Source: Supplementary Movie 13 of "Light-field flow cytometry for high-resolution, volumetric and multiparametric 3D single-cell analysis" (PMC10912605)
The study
The authors build an imaging flow cytometer that records cells carried through a microfluidic channel and computes a 3D volume from single camera frames, using a microlens array and deconvolution. They test it on beads and several cell types.

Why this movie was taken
It belongs to a series on Jurkat cells (human T lymphocyte line) untreated or given 1 µM staurosporine, a protein kinase inhibitor widely used to induce apoptosis, for different times. Here treatment lasted 300 min; cells were then stained and, according to the Methods, fixed before imaging. Cyan is the nucleus (SYTO16, 516 nm fluorescence); magenta is mitochondria (MitoTracker Deep Red, 680 nm). One panel: a wireframe box marks the reconstructed volume, with X, Y, Z axes. The printed clock runs from 0.100 to 0.205 s; it is recording time, not treatment time. Acquisition was at 200 frames per second. Scale bar 32.5 µm (500 voxels).

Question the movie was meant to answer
What do the nucleus and mitochondria look like in 3D in flowing cells after 300 min of staurosporine?

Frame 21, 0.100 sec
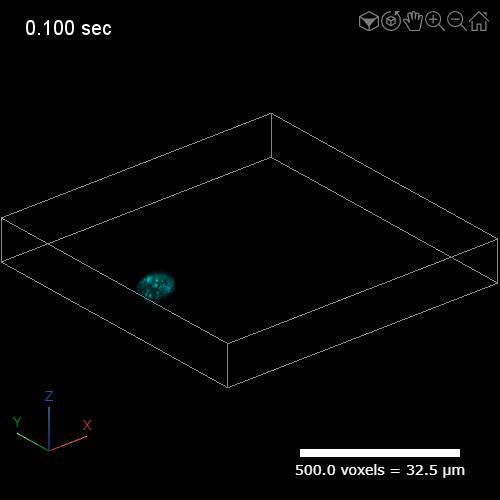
A Jurkat cell, a human T lymphocyte line, normally has a large round nucleus filling most of the cell, with mitochondria packed into the thin surrounding cytoplasm. Those mitochondria hold a membrane potential that drives ATP synthesis and draws in MitoTracker Deep Red, while SYTO16 binds nucleic acid and marks the nucleus. Staurosporine blocks many protein kinases; in Jurkat cells this is known to permeabilise mitochondria, release cytochrome c and activate caspases, which condense and cut up the chromatin. The movie asks how far both organelles have gone after 300 min. The cells are fixed, so any movement is transport by flow, and each cell is a snapshot of its own stage of death. Earlier in this recording a nucleus already split into three lobes crossed the volume at 0.000, 0.010 and 0.020 s, advancing about 13 µm per 5 ms, with only MitoTracker shown in between. The stains therefore take turns, and one cell can stay in view for several frames.

The cell now in view still has a single nucleus, roughly 7–8 µm across, not split into separate apoptotic bodies. SYTO16 is uneven within it, with small bright foci among dimmer areas, which may be chromatin beginning to condense, though normal heterochromatin or deconvolution grain could look similar. This frame shows only SYTO16, so it says nothing about this cell's mitochondria.

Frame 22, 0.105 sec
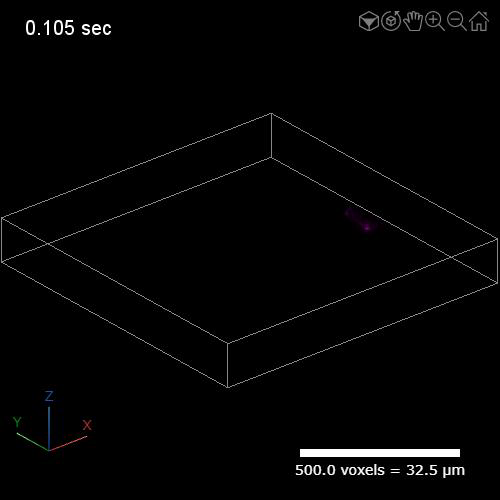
The flow now shows mitochondria of another cell or fragment: a dim patch of MitoTracker signal about 6 µm long, with one brighter spot at one end, near the downstream edge of the volume. At about 13 µm per 5 ms the first nucleus should have moved only a little way in, and this patch lies about 40 µm further downstream than that, so it belongs to a different particle.

The absence of SYTO16 here is only the stains taking turns, so the patch need not be a nucleus-free apoptotic body. A dim cluster with one bright spot would fit mitochondria that kept dye unevenly, but a cell imaged near the edge of the volume could look similar. No MitoTracker shows where the first nucleus should now be. Its mitochondria may be too dim to display, or the two frames may come from separate stretches of the recording, so loss of potential in that cell is not shown.

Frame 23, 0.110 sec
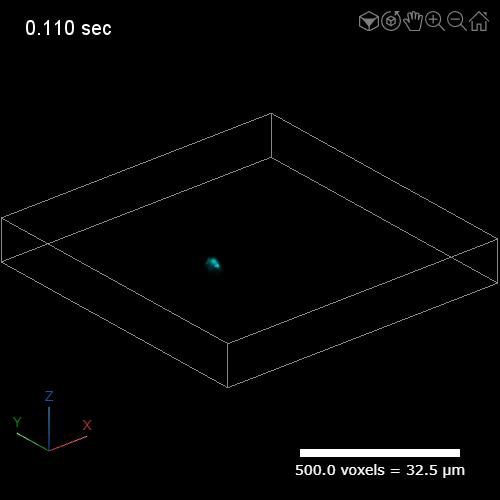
The flow now brings in a small, compact piece of SYTO16-stained nuclear material, only about 3 µm across and less than half the width of the first nucleus. It is bright and uneven, with the strongest stain toward one side. This size and density would suit late apoptosis, in which caspases free the nuclease CAD from its inhibitor, DNA is cut between nucleosomes (PMC2713420), and chromatin collapses into a dense ball or breaks into pieces. It is therefore probably a shrunken nucleus or a fragment in an apoptotic body. A cell partly outside the volume, or a nucleus whose dimmer edge falls below the display range, would also look this small.

It is not the first nucleus further along: it is far smaller and has advanced only about half the distance the flow should carry a cell in 10 ms. Only SYTO16 is shown in this frame, so whether this piece carries mitochondria remains unknown.

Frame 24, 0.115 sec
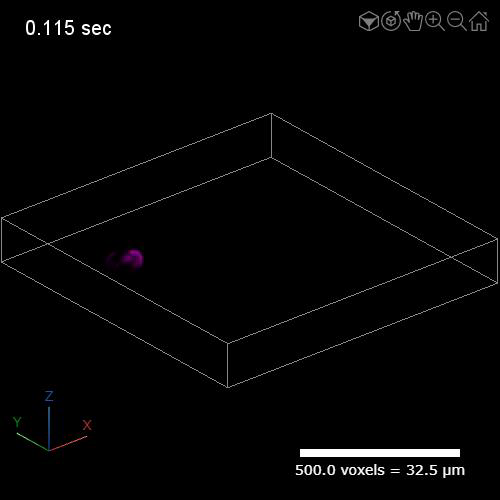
MitoTracker-stained mitochondria now form a curved, compact cluster about 5 µm across, with a much fainter patch beside it, making roughly 7–8 µm in all. The brighter material arcs partly around a dimmer interior, as mitochondria would when crowded around a nucleus or gathered at one side of the cytoplasm. Staurosporine is known to fragment and cluster mitochondria, which could explain the lopsided pattern, but a projected view of a thin cytoplasm could look similar. The retained dye suggests these mitochondria held some potential when stained, though not how much.

The cluster lies about 20 µm upstream of the small nuclear piece seen 5 ms earlier. The flow carries cells the other way, so the two belong to different cells. This cell's nucleus is simply not displayed in this frame, because the stains take turns.

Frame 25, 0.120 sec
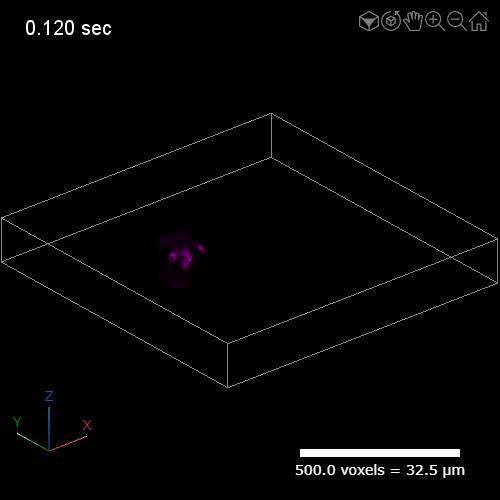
The cell now in view carries its MitoTracker-stained mitochondria in separate clumps: two bright lobes in a core about 5 µm across, a small detached rod-like piece a few micrometres away, and much fainter patches on two sides. The whole spans about 11–12 µm, close to a Jurkat cell's diameter, so the bright mitochondria probably occupy only part of the cytoplasm. Uneven loss of potential among fragmented mitochondria would produce this, as is known in staurosporine-induced apoptosis, though the faint patches could be reconstruction residue.

The bright core lies about 12 µm downstream of the previous cluster, one step of the flow, so it could be the same cell seen at another depth or angle. However, MitoTracker has now been shown twice running, which more likely marks a join between two stretches of recording and a second cell. Either way, fixed mitochondria cannot rearrange in 5 ms. The nucleus is not displayed in this frame, so its state is unknown.

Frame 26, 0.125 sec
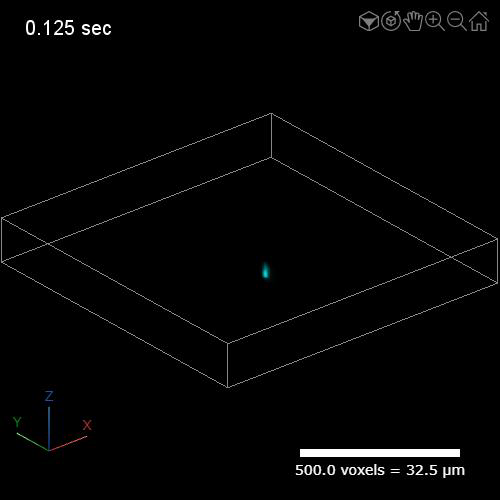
The flow now carries in a much smaller SYTO16-stained body, about 1–1.5 µm wide and 3 µm long, with smooth, intense stain. Its long axis lies along Z, where light-field resolution is poorer, so the true shape may be rounder.

Its visible volume is only a few cubic micrometres, depending on where its blurred edge is drawn, and at most a few per cent of the first nucleus. A diploid human genome's bare DNA alone occupies about 6–7 µm³, and chromatin adds protein to that, so condensation is unlikely to fit a whole nucleus into it. It is therefore probably a chromatin fragment, such as caspase-driven nuclear break-up produces. No sister fragments appear within a cell's width, which favours a shed apoptotic body over a nucleus breaking up inside an intact cell. Stained debris, or a nucleus whose dimmer parts fall below the display range, remains possible.

It lies over 20 µm downstream of the previous mitochondria, more than one step of the flow, so the two probably do not belong to one cell.

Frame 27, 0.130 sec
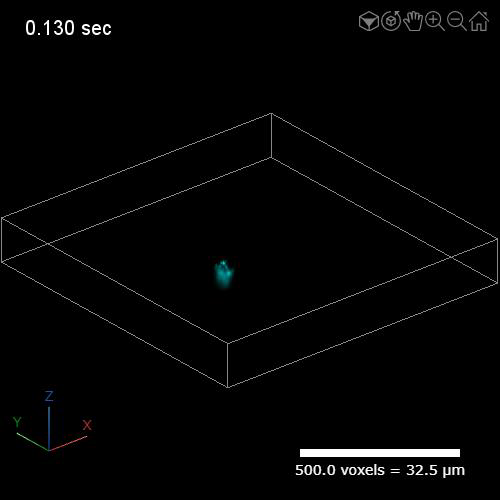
The flow now brings in a larger SYTO16-stained body, about 4 µm wide and 5–6 µm along Z. Fixed chromatin could not expand from the previous fragment in 5 ms, and this body lies about 11 µm upstream of it, so it is another particle. SYTO16 appearing twice running again suggests a join in the recording. Its visible volume is roughly 40–50 µm³, about one-fifth of the first nucleus. Unlike the last fragment, that is enough to hold a whole condensed genome, so this is plausibly a complete shrunken nucleus, though a large fragment would also fit.

The chromatin has small bright foci along one end, around a dimmer pocket, and fades smoothly toward the other. In apoptotic nuclei studied elsewhere, chromatin first condenses against the nuclear envelope and then breaks into beads, before the nucleus falls apart. The foci could be an early form of that, but an ordinary nucleolus or uneven reconstruction along Z could look similar.

So far the SYTO16 bodies differ widely in size, consistent with cells dying out of step.

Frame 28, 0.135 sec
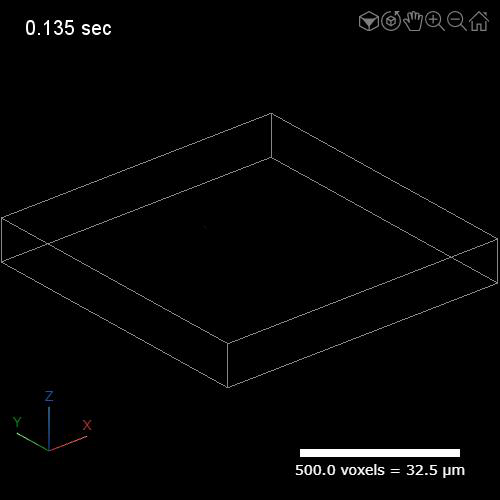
No clearly stained cell is displayed now. Fixed chromatin cannot disperse in 5 ms, so the loss of SYTO16 signal reflects flow or the change of displayed stain, not nuclear breakdown. Only a barely detectable speck, under about 1 µm, remains, too faint to assign to an organelle; it could be debris or reconstruction residue.

At the speed of cells followed earlier, about 13 µm per 5 ms or 2.6 mm/s, a cell crosses this roughly 70 µm wide volume in about five frames. The shrunken nucleus should therefore still be inside. If this is MitoTracker's turn, its mitochondria may hold too little dye to display, as loss of membrane potential would cause. If the frame comes from a separate, empty stretch of the recording, it says nothing about that cell. The frames cannot separate these, so the near-empty volume is not evidence of lost potential.

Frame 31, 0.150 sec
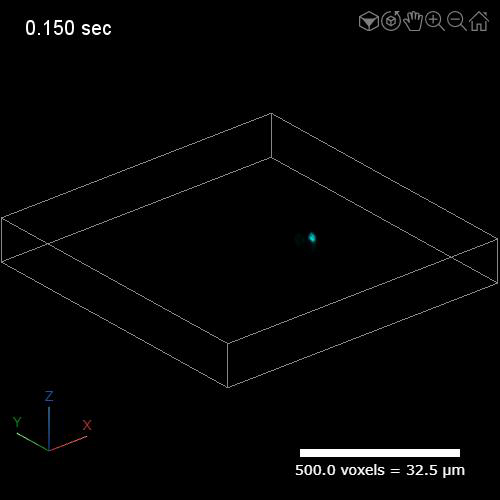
The flow carries one very small particle through the volume, probably an apoptotic body holding both chromatin and a trace of mitochondria. A SYTO16 body about 1.2 by 2.5 µm at 0.140 s is followed by a dim MitoTracker speck under 2 µm and now a SYTO16 body about 1.4 by 2 µm. The two SYTO16 views lie about 31 µm apart along the flow after 10 ms, in line with other cells followed here, and the speck lies almost midway between them. In Jurkat cells dying from other triggers, some apoptotic bodies carry DNA and some carry mitochondria (PMC5663759).

The visible chromatin is only a few cubic micrometres, too little for a whole genome, so it is probably a fragment such as caspases and CAD would produce. The speck could be a few mitochondria in the same shed piece, or the brightest part of a largely depolarised network. A faint SYTO16 patch about 2.5 µm to one side recurs in both views; it may be less condensed chromatin in this particle, or reconstruction residue.

The particle entered upstream of the shrunken nucleus seen at 0.130 s, so it is not that cell moved on.

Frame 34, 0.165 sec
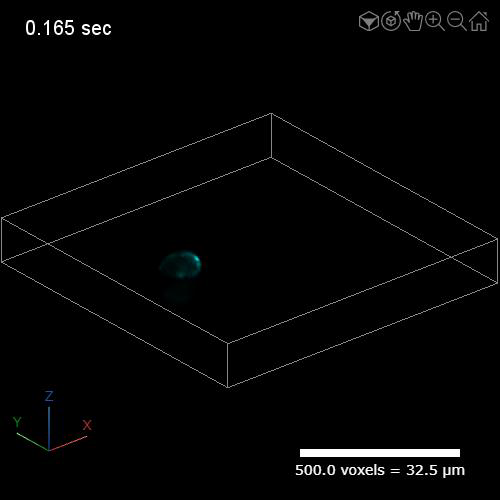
The flow now brings in a nucleus that is still large, about 8.5 µm by 5–6 µm, and whose chromatin stains most at its edge. SYTO16 forms a bright, uneven rim with a few intense spots around a dimmer interior. In apoptotic nuclei studied elsewhere, chromatin first condenses in a ring beneath the nuclear envelope, then breaks into beads and collapses, so this could be near that first stage. However, untreated Jurkat nuclei recorded the same way show equally strong bright rims and arcs, so normal peripheral heterochromatin or edge enhancement by reconstruction explains it at least as well. What is secure is that this nucleus has not shrunk or split. The much fainter patch about 7 µm away is probably reconstruction residue, since similar copies lie below untreated nuclei.

Two small MitoTracker bodies passed first, about 2.5 µm and then just over 1 µm across. The second, at 0.160 s, lies one flow step upstream of this nucleus and in line with it, so it is probably part of this cell's mitochondria rather than a separate bleb.

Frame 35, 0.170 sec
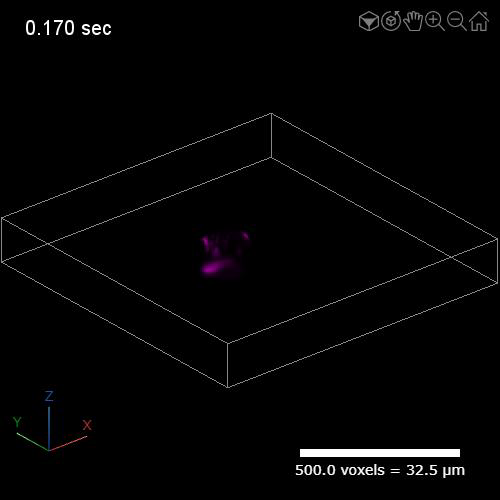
The same cell most likely moves on, now shown by its mitochondria. A smooth, bright MitoTracker band about 6–8 µm long lies along one side, and two small separate pieces, each about 1–3 µm, sit toward the other with faint streaks between them. Together they span about 9–10 µm, nearly a whole cell, around a dim interior that could house the rim-stained nucleus. The signal lies about 9 µm downstream of that nucleus, close to one flow step and within a cell's width of where it should be, so this cell probably pairs a large nucleus with mitochondria that still hold dye.

This cell's mitochondria looked like a spot of little over 1 µm when it probably entered at 0.160 s. A fixed cell cannot gain mitochondria in 10 ms, so how much of the network is recovered depends on where the cell is. An uneven, fragmented network that lost potential in parts would fit the clumps, but MitoTracker Deep Red does not depend on potential alone. The band lies below the small pieces along Z, about as far as the faint patch lay below the nucleus, and is blurrier, so reconstruction along depth may have shaped it.

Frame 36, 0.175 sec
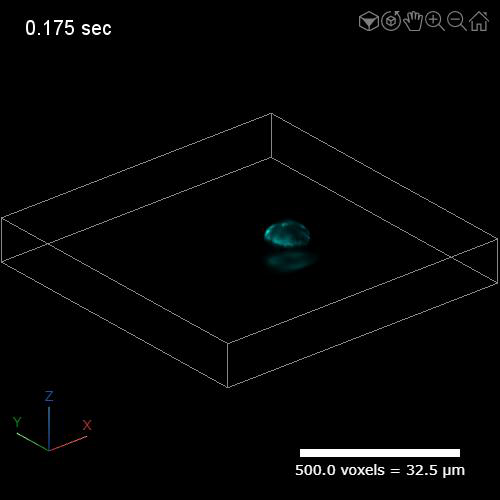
The large nucleus seen at 0.165 s most likely comes into view again, now about 9 µm across and about 26 µm further along the flow, the distance a cell covers here in 10 ms. With the mitochondria shown between the two views, this cell probably kept a whole, unshrunken nucleus together with dye-holding mitochondria after 300 min. Its chromatin stains brightest along part of the rim, with small foci near the top and a beaded lower edge around a dimmer interior. This could be the early condensation beneath the nuclear envelope known from apoptosis, but rims at least as strong occur in untreated cells recorded this way. The edge pattern persisting across two views makes it less likely to be random grain, without making it a sign of death.

A dim, blurred patch of nearly the same outline lies about 6 µm below along Z, too closely matched to be a likely fragment. It is stronger than the patch below the same nucleus 10 ms earlier, and fixed chromatin cannot have changed, so it is probably reconstruction residue or the poorly recovered lower face. The MitoTracker band at 0.170 s lay at a similar depth offset and is weak evidence of uneven membrane potential for the same reason.

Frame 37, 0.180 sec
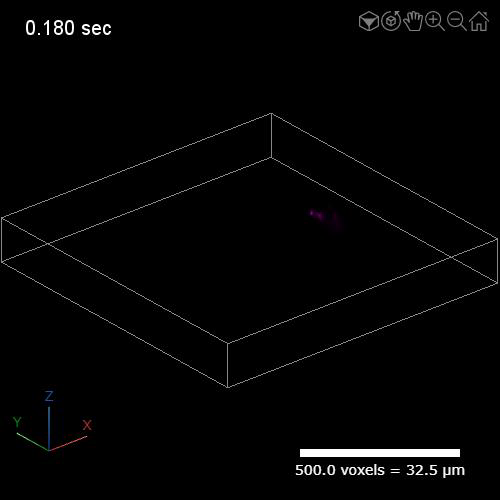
The large nucleus has moved toward the downstream edge, and the display shows sparse, weakly stained mitochondria close to where it should be: two MitoTracker spots, each about 1 µm or less, lie close together, with a much fainter streak to one side, about 7 µm overall. They lie about 27 µm along the flow from the mitochondria at 0.170 s, the distance a cell travels in 10 ms, so they probably belong to the same cell.

If so, the drop from a 9–10 µm pattern to a few dim spots cannot be biological, because fixed mitochondria do not lose dye in 10 ms. Recovery or excitation near the edge of the volume is the likelier cause. Taken alone, short separate pieces would have suggested mitochondrial fission and lost potential, as known in staurosporine-induced apoptosis. Seen as part of this cell, they do not show that it lost mitochondrial staining, and small dim spots elsewhere deserve the same caution.

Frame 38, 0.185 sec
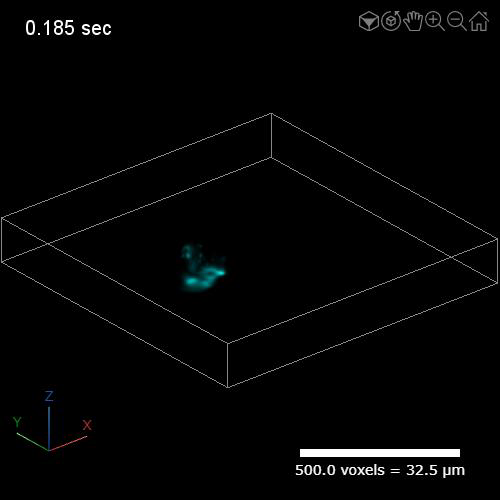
The flow now brings in a cell whose chromatin looks irregular rather than round. SYTO16 fills a bright, curved band about 8–9 µm long with a small dim pocket and intense ends, while a fainter, grainy portion extends above it, giving about 10 µm overall. Chromatin packed into a crescent at one side of the nucleus, with the rest thinned or starting to separate, would fit a nucleus on the way to break-up. The two portions remain joined by weak stain, so detached apoptotic bodies are not shown.

The portions sit about 5 µm apart along Z, close to the offset of the blurred copy at 0.175 s. Untreated nuclei recorded the same way can also carry a lower portion that is brighter than, and differently outlined from, the grainy part above it, so poor depth recovery may have created much of this shape.

This nucleus lies about 30 µm upstream of the previous mitochondria, so it belongs to another cell.

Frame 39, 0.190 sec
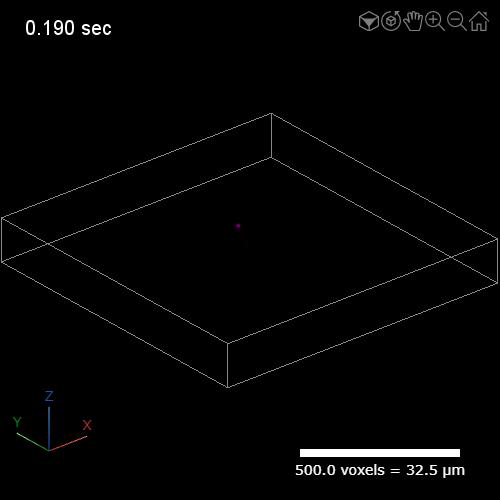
The irregular nucleus most likely moves one step along, and its cell now shows only one weak MitoTracker spot, about 1 µm or less across. The spot lies about 13 µm downstream of the nucleus's upper lobe, which is where the flow should have carried that lobe, so the two probably belong to one cell. The nucleus itself is not displayed because the stains take turns.

The spot is about the size of a single short mitochondrion, such as the fission known in staurosporine-treated cells produces, but it is close to the resolution limit, so its true size and shape are uncertain. A cell with disturbed chromatin and almost no visible mitochondrial dye would fit lost membrane potential late in apoptosis. However, in another cell here the displayed mitochondria went from a spot to a cell-wide pattern and back within 20 ms, which fixed cells cannot do, so weak recovery could equally hide the rest of this network.

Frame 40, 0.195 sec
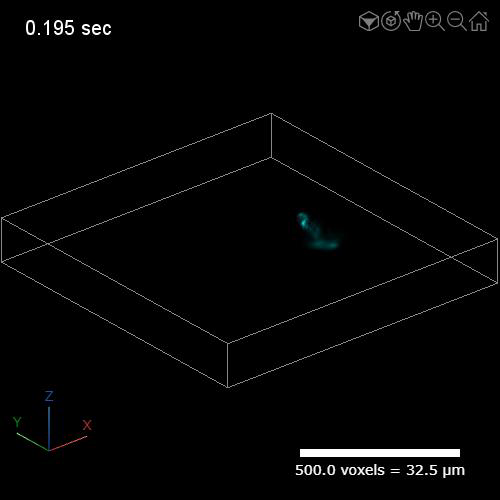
The irregular nucleus of 0.185 s most likely comes into view again, about 30 µm further along the flow after 10 ms. A compact SYTO16 lobe, about 2 by 3.5 µm, curls around a tiny dim pocket and holds one intense focus, and weak, grainy stain joins it to a smoother band about 5–6 µm long. The general plan, a grainy upper portion joined to a smoother lower band, is the same in both views. The band is now much shorter and dimmer, a change that fixed chromatin cannot make, so turning in the flow or reconstruction must account for it.

An uneven nucleus of this kind would fit one caught while breaking up, when caspases have cut the lamina and condensed chromatin is being pulled into lobes, as known in other apoptotic cells. A nucleus bent or stretched by flow could look similar.

The band is blurred and lies about 5 µm below the lobe along Z, as in other nuclei here and in untreated ones, so only the upper lobe is reasonably secure. With the spot at 0.190 s, this cell showed very little MitoTracker, though incomplete recovery could explain that.

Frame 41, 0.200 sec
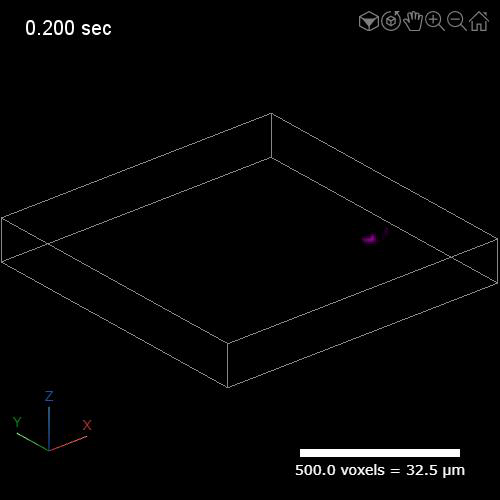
The display now shows a small group of mitochondria that kept some MitoTracker: a compact, slightly curved patch about 3 µm long, with a much fainter streak about 3–4 µm away. The patch lies within a cell's width of where the irregular nucleus should have moved, so it could be part of that cell's mitochondria, on the side of the smoother chromatin band. It does not line up with the spot at 0.190 s, so it may instead be another mitochondrial group or another particle.

This is far less than the shell of mitochondria expected around a healthy Jurkat nucleus. It would fit fragmented mitochondria clustered at one side of a dying cell, with the rest too depolarised to take up much dye, or a shed bleb. The patch is near the downstream edge of the volume, where another cell also showed little of its mitochondria, so incomplete recovery would look similar. The nucleus is simply not displayed in this frame.

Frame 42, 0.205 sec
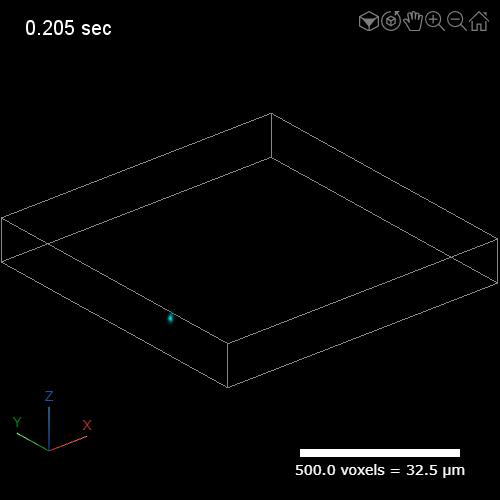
The flow now brings in another tiny SYTO16-stained body, about 1.2 µm wide and 2–2.5 µm along Z, too small to be a whole Jurkat nucleus. It is probably a chromatin fragment in a shed apoptotic body, such as caspases and CAD produce, though stained debris or the brightest core of a dim nucleus would look similar. The bodies at 0.125 s and at 0.140 and 0.150 s, the last two probably one particle, had nearly the same narrow, Z-stretched form, so poor depth resolution probably sets much of that shape, and the true fragments may be smaller and rounder.

It lies near the upstream edge, over 40 µm from the mitochondrial patch seen 5 ms earlier, so it is a different particle.

Over the recording, SYTO16 bodies range from whole-sized nuclei to fragments, which fits asynchronous apoptosis after 300 min. Bodies as small as this one do not appear in the matching recording of untreated cells. The mitochondrial state is less certain: the stains are shown in turn, and the visible extent of one cell's mitochondria varies with its position, so dim MitoTracker cannot be read directly as lost potential.

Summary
Staurosporine blocks many protein kinases. In Jurkat cells it is known to permeabilise mitochondria and activate caspases, which condense and cut up chromatin. These cells were fixed, so changes between frames are transport and display, not death in progress. Each frame shows one stain only, here and in untreated cells. The flow carries a cell about 13–16 µm per 5 ms, roughly 3 mm/s, so one cell can appear in several frames, its nucleus and mitochondria in turn. The recording also seems to join separate stretches.

A nucleus split into three lobes passed at 0.000–0.020 s, and another in pieces at 0.085 s. One large nucleus was intact at 0.100 s, and another, with an edge-weighted pattern, was probably seen twice (0.165, 0.175 s). A body at 0.130 s could be a shrunken whole nucleus, and one at 0.110 s a condensed nucleus or fragment. Bodies at 0.125 and 0.205 s, and one seen twice at 0.140 and 0.150 s, were probably chromatin fragments. An irregular nucleus, probably seen twice (0.185, 0.195 s), may have been breaking up, but poor depth recovery shaped part of it.

MitoTracker marked clusters or separate clumps at 0.115, 0.120 and 0.170 s, and small, often dim bodies elsewhere. This range fits cells dying out of step.

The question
The movie answers it partly. After 300 min, nuclei range from large and whole (0.100, 0.165–0.175 s) through a probably condensed one (0.130 s) to lobed nuclei (0.000–0.020 s) and small probable fragments (0.125, 0.205 s). In the matching untreated recording no SYTO16 body covers less than about 8 µm² in projection, whereas 7 of 20 SYTO16 frames here do. This supports nuclear break-up under staurosporine, although some frames repeat a cell.

Mitochondria appear as lopsided clusters, clumps or weak spots. Their displayed area has a median of about 10 µm² per frame, against 33 µm² in untreated cells. That fits lost potential or fragmentation, but staining and display scaling may differ between recordings, and one cell's mitochondria can look like a spot or fill the cell depending on position. Both organelles can be linked in a few cells by following them along the flow, but never in one frame, so their exact arrangement is not shown.

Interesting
1. A nucleus in separate pieces (0.085 s) lies midway along the flow between two views of a MitoTracker cluster (0.080, 0.090 s). This cell probably kept some mitochondrial dye after its nucleus broke up. Confidence is moderate, since the stains were not shown together and MitoTracker Deep Red also depends on mitochondrial mass. Simultaneous two-channel imaging with TMRM before fixation, and TOM20 staining, would test it.

2. One tiny particle (0.140–0.150 s) seems to carry both a chromatin fragment and a mitochondrial speck. Apoptotic bodies from Jurkat cells dying from other triggers can carry either or neither (PMC5663759). Confidence is moderate, because the link rests on position along the flow. Annexin V with both stains imaged together would test it.

3. The edge-weighted chromatin of the large nucleus (0.165, 0.175 s) could be condensation beneath the envelope. Confidence is low, because untreated nuclei show rims at least as strong in the same kind of recording. Confocal imaging of the same sample, with cleaved caspase-3 and lamin staining, would separate early condensation from reconstruction.

